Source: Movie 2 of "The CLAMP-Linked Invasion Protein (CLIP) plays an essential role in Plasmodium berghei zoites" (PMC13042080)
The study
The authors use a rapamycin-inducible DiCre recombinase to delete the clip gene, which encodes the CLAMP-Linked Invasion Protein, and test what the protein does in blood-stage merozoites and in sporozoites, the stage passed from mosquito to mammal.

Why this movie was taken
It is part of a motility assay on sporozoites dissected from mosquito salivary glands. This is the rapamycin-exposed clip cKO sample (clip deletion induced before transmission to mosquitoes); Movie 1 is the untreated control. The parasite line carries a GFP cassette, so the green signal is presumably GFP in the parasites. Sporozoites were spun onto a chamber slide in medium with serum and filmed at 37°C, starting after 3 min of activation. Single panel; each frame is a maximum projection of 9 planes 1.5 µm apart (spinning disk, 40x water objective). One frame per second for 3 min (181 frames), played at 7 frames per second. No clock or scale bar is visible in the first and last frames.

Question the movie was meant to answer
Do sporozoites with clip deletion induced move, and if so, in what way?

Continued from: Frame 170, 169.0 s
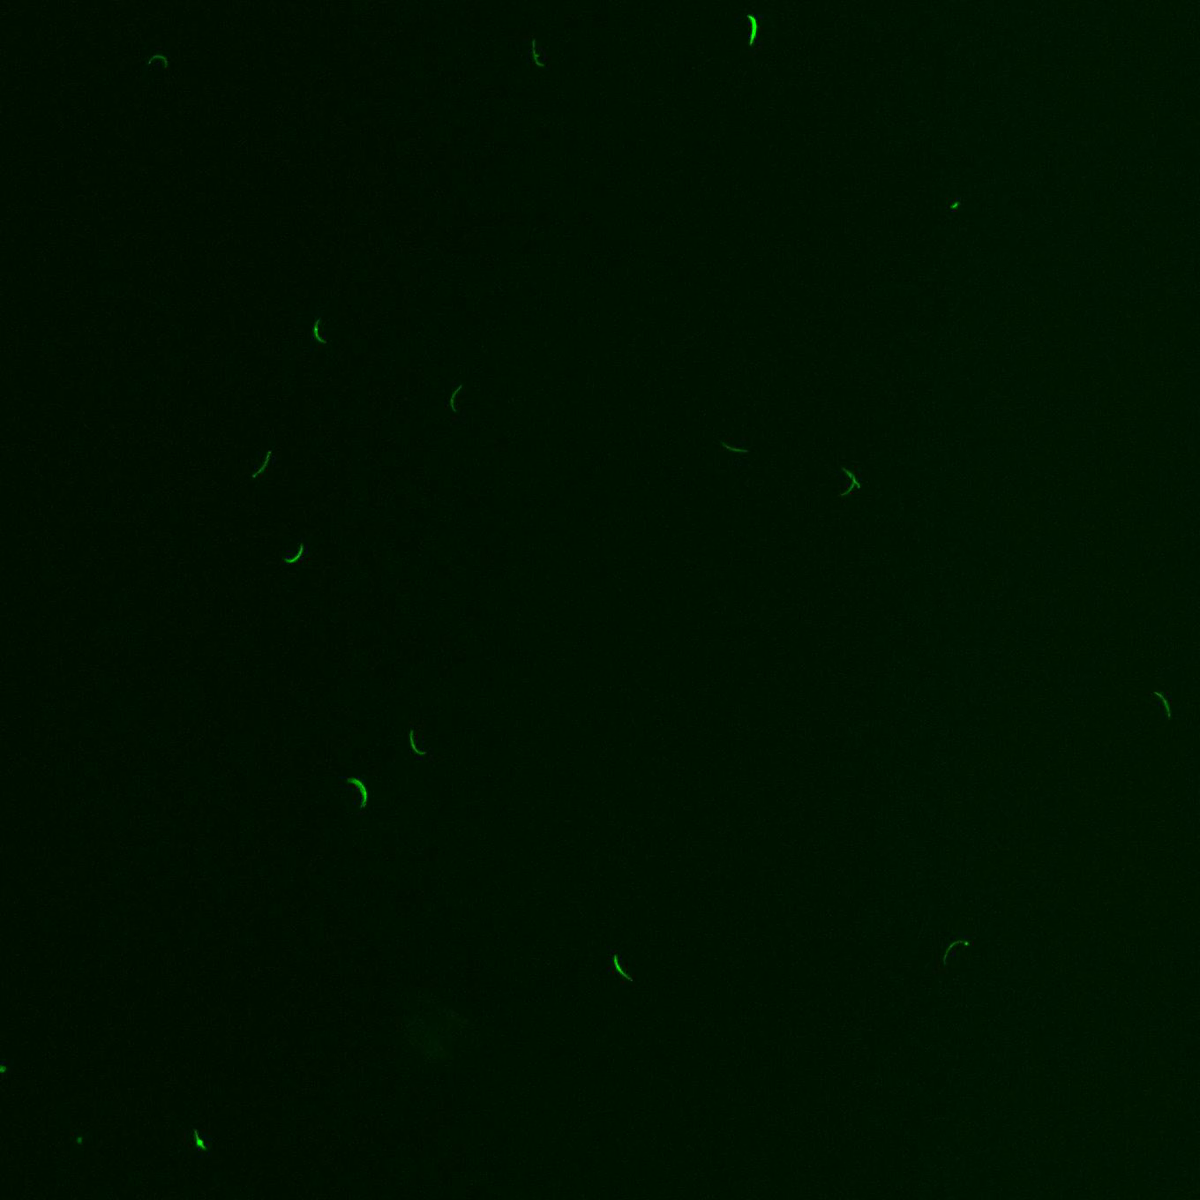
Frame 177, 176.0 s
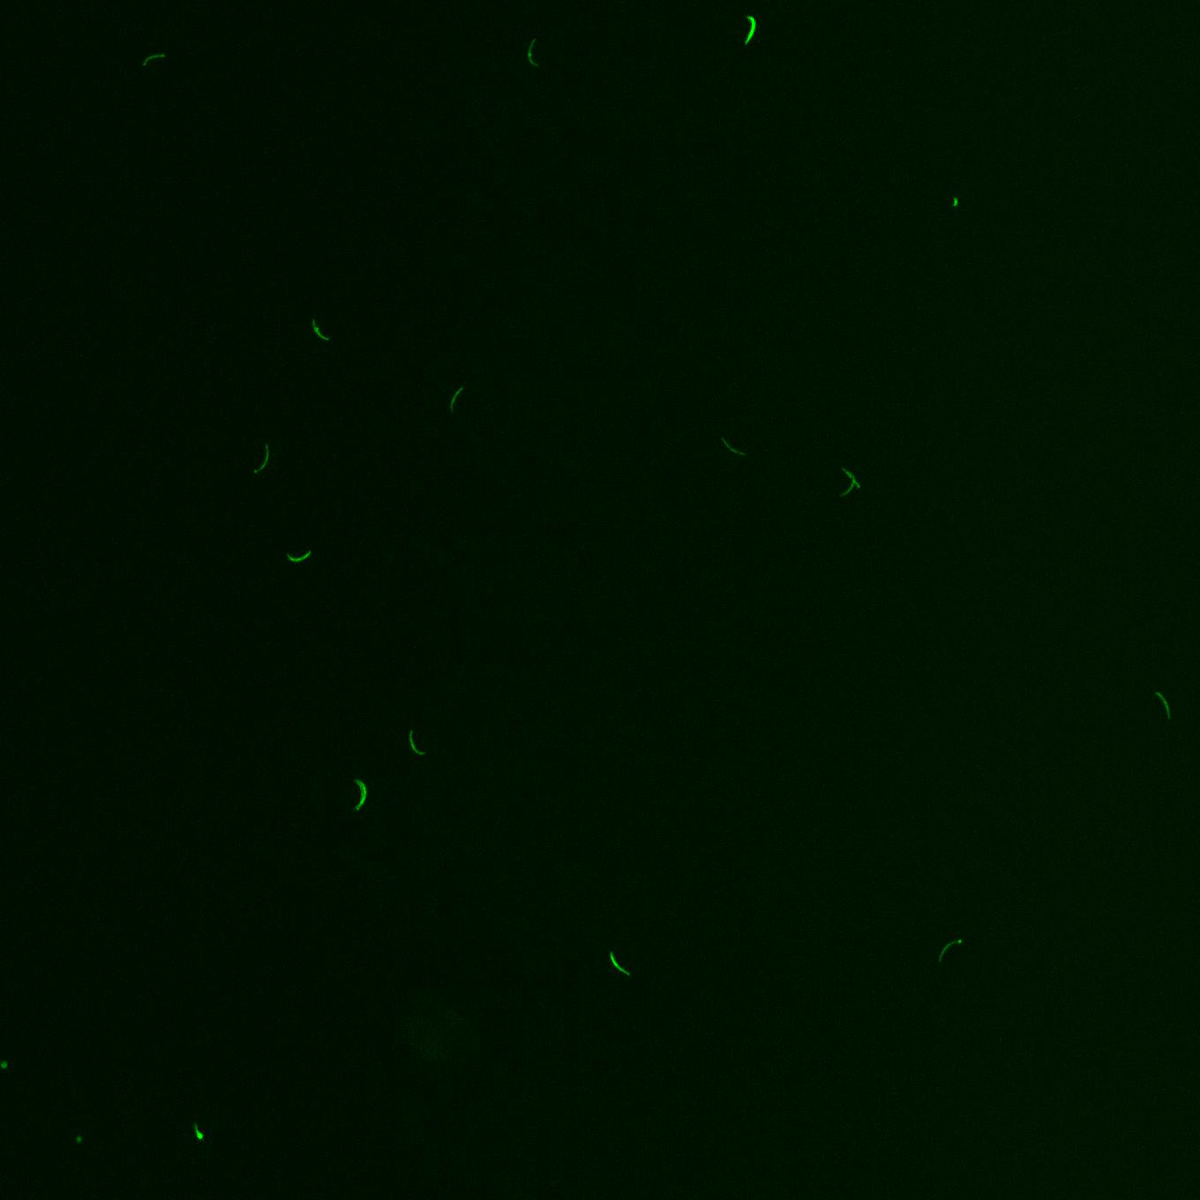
The sporozoites still do not glide. Wild-type travel would be about 7–14 µm in 7 s, but no cell's middle moves more than roughly a quarter of a body length. The bright lower-left crescent swings about 30° back toward upright. The slow swing follows its own arc, but a cell that keeps leaning and righting gains no distance, so loose rocking remains likelier than a sustained motor stroke.

The tight crescent on the left rolls through a straighter profile and reopens with its ends turned about 30°, its middle almost unmoved. The dim crescent above it, the bright cells near the bottom and the round body at the left edge shift slightly the same way, again as flow would carry them.

The upper-right cell stays end-on and wobbles with little travel, so it could now be resting on one pole, less clearly free than I suggested at 169 s. The dim lower-left crescent, the cluster and the right-edge cell hold still, probably adhered without productive traction.

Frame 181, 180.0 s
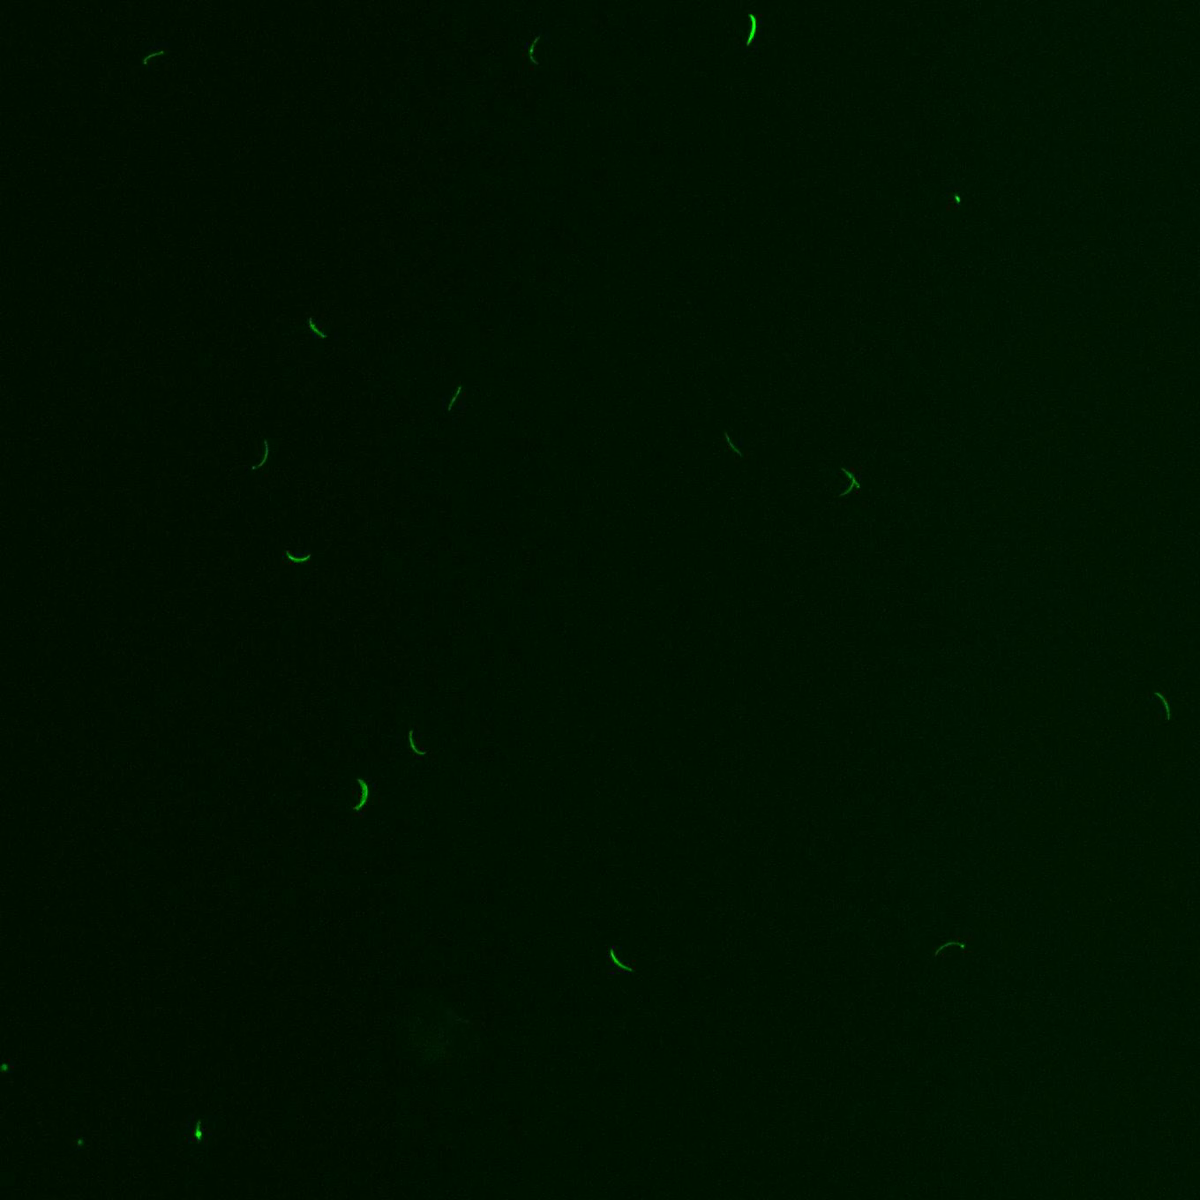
The sporozoites end the recording without gliding. In these 4 s wild-type travel would be about 4–8 µm, but no cell's middle shifts by more than about a fifth of a body length. The lower-right cell turns about 30° around a nearly fixed middle, the faint central cell turns about 20°, and two centre-left crescents roll to straighter profiles. Thermal rotation can account for turns this size. The middles of the tight crescent and bright lower-left cell barely move, and the dim lower-left crescent, cluster and right-edge cell hold still.

Over three minutes, wild-type parasites could have covered 180–360 µm, enough for several circles, yet none here completed even one. In the untreated companion movie at least 14 of about 45 sporozoites did so. The usual pattern here was passive tumbling, with a few probably adhered cells. CLIP loss probably prevents productive traction: weak adhesion could explain the loose cells, and failed coupling or release the stuck ones. However, tumbling and fixed cells also occur without deletion, so neither state by itself reveals the molecular step that fails.

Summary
Salivary gland sporozoites normally glide by secreting adhesins at the apical tip and pulling them rearward with an actin-myosin motor. Wild-type cells circle on glass at about 1–2 µm/s. Here about sixteen crescents, presumably GFP-filled, plus a cluster, turned and rolled for 180 s, and none glided.

Two cells, the dim lower-left crescent and the right-edge cell, made the same tiny shift and so probably moved only with the stage; they look adhered. The tight left crescent turned about 120° between 56 and 109 s, and the bright lower-left crescent rocked and returned. Both ended near where they began, so they are probably loosely tethered rather than free. Most others rolled through straight profiles and wandered. Over the whole movie the loose cells shared a slow drift of a little under one body length, which one round body followed while another stayed put. The upper-right cell went farthest, just over two body lengths, and one crescent left past the top edge. Individual wandering was as large as the shared drift, and larger over 20 s, so slow flow and thermal motion together explain the translation; thermal motion probably explains most turning.

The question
No sporozoite in this field glides. They move only by turning, rolling, rocking and drifting: from 0 to 180 s no cell traces a circle or advances steadily along its own curve. In the untreated movie at least 14 of about 45 sporozoites complete one to about twenty circles, all in the same sense, travelling roughly one body length every 9 s when gliding. The untreated non-gliders tumble at about the same speed as the cells here, so what is missing after deletion is the gliding class. This resembles *clamp* deletion, where 1 of 864 sporozoites glided against 43.5% of untreated ones, and most waved or floated (PMC10047546).

One small field per condition cannot exclude poorer viability or activation. Excision and microneme secretion are not visible. In the *clamp* line, deletion also removed the GFP cassette and left mCherry (PMC10047546), so whether the signal here is GFP and marks excised cells depends on how the *clip* line was built. The movie also cannot tell failed adhesion from failed traction or release.

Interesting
1. Three states seem to coexist: fixed, tethered and drifting. CLIP loss might leave initial attachment partly intact but block its maturation or turnover. However, at least one nearly fixed cell also occurs in the untreated field. The slow rocking does not resemble patch gliding, where cells shuttle over one adhesion at peak speeds above normal gliding (PMC8557484), though weak motor strokes remain possible. Reflection interference imaging of contacts, cytochalasin D and washing under controlled flow would test this; motor-driven rocking should stop with the drug.

2. These non-gliding parasites came from salivary glands, yet loss of TRAP nearly blocks gland entry (PMC8557484) and loss of CLAMP sharply reduces it (PMC10047546). They may enter by residual motility, cling outside, or come from contaminating haemolymph. This is an inference, not something filmed. Comparing haemolymph and gland counts, protease treatment of intact glands and genotyping would help.

3. The bottom-left parasite carries a bright mid-body swelling from start to finish. At least two untreated sporozoites carry a similar one and did not glide, so it is unlikely to result from *clip* deletion. It could be early transformation, damage or an attached body; confidence is low. Membrane and nuclear dyes and a viability stain would distinguish these.

